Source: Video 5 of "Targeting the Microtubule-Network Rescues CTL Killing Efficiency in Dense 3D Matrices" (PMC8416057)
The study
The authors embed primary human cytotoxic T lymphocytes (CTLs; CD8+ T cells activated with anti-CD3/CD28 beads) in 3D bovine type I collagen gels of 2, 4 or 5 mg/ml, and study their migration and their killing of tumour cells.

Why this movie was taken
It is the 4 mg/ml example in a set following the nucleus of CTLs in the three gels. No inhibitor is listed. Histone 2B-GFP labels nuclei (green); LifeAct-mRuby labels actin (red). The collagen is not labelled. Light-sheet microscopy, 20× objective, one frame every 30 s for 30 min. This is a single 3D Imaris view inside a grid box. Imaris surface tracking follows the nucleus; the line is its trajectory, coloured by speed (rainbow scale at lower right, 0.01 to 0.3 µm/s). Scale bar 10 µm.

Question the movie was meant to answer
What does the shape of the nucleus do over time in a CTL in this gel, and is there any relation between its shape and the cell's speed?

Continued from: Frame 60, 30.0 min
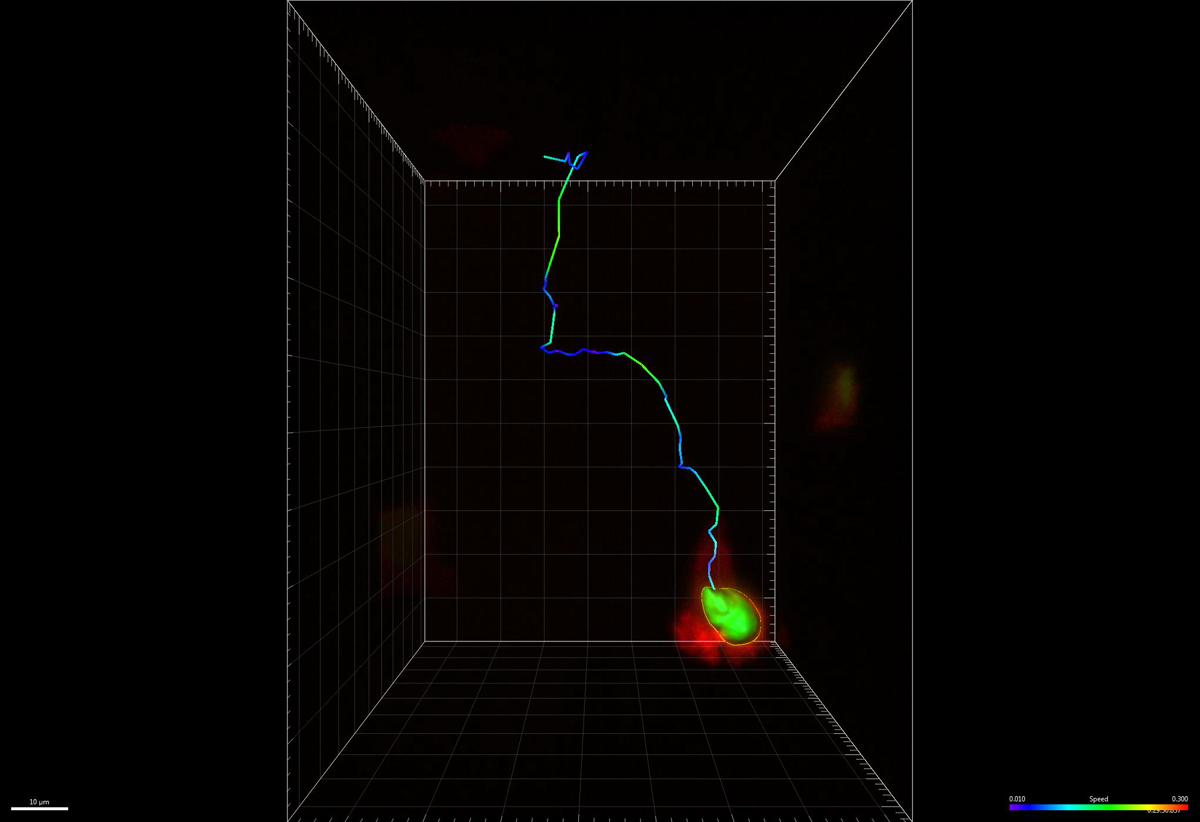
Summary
This activated human CD8+ T cell crawls through collagen by putting out F-actin protrusions, settling on one, and bringing its nucleus after it, probably by frontal traction and rear actomyosin contraction. Its nucleus travels roughly 120 µm along its path and ends about 87 µm from its start in this view, a mean of about 0.07 µm/s in alternating runs and stalls. It reorients with a reshaping nucleus (0–3 min), then passes a probable pore at close to 0.2 µm/s (about 4–5 min), rounds up, and explores with competing protrusions (5.6–9 min, including 7.6 min). After a short lunge it turns. From about 13 min chromatin moves lobe by lobe through a neck, and the nucleus sits as a dumbbell at 16–17.3 min. It comes free by 18.3 min as the actin-rich rear jumps forward, speeds up at 19.3–19.8 min with a small leading bud, brakes at a turn (22.4 min), passes another neck quickly (24.4–25.9 min), and ends still travelling, as a smooth teardrop beside a new actin lobe (30.0 min). Pores are inferred from necks that stay in place, because the collagen is unlabelled.

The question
The movie answers the shape part clearly: the nucleus deforms repeatedly and largely reversibly, between compact bodies, buds, bars, crescents and dumbbells (0.0, 7.6, 17.3, 19.8, 30.0 min). It shows no simple link to speed. The longest slow stretch includes the persistent neck (13–17.8 min, about 0.025 µm/s), and the cell speeds up after release (19.3 min). Yet deformed nuclei also move fast (4.6, 19.8, 24.9 min), among them the fastest run, and rounded ones move slowly (7.6, 22.9 min). Across all 59 steps, the length of the nucleus in this view and its speed have a rank correlation of only about 0.1, not distinguishable from none. In fibrosarcoma cells, by contrast, each rounding of the nucleus came with a peak in speed (PMC6627020). A prolonged block at a pore may slow this cell, but shape alone does not predict speed. This is one cell, seen in projection, and rotation can mimic rounding. The companion cell in 2 mg/ml bends and pinches only briefly and the one in 5 mg/ml forms dumbbells repeatedly. That fits confinement as the cause, but it is one cell per gel.

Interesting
First, a neck 4–5 µm wide took about five minutes to clear, a narrower one (about 3.5 µm) only about a minute, and the first, about 5 µm, about a minute. Fibre compliance, traction or prior softening of the nucleus could differ. I am fairly sure of the timing, unsure of the cause. Imaging labelled collagen with fibre displacement, and altering lamin A/C, would help separate these.

Second, a small chromatin bud often enters the front before the bulk follows (4.1, 9.2, 13.2, 19.8 min). It could act as a wedge or probe pore size. I am moderately confident it recurs; its function is a guess. Higher-resolution 3D imaging in channels of defined width, with lamin and myosin reporters, would test it.

Third, F-actin is concentrated at the nuclear necks, about 1.5 times the rest of the cell on average (4.1–4.6, 13–17, 24.4 min). Dendritic cells build an Arp2/3-dependent actin network around the nucleus in constrictions, which helps it deform, whereas neutrophil-like cells with little lamin A/C do not (PMC4796365). This T cell may use something similar, or the notch may simply be filled with cortex from both sides. I am confident of the pattern, not the role. Acute Arp2/3 or myosin inhibition during a squeeze would test it. The rounded F-actin lobe that swelled behind the plugged nucleus (16.3–17.3 min) could be a pressure-driven bleb or a failed protrusion; a membrane marker would tell.

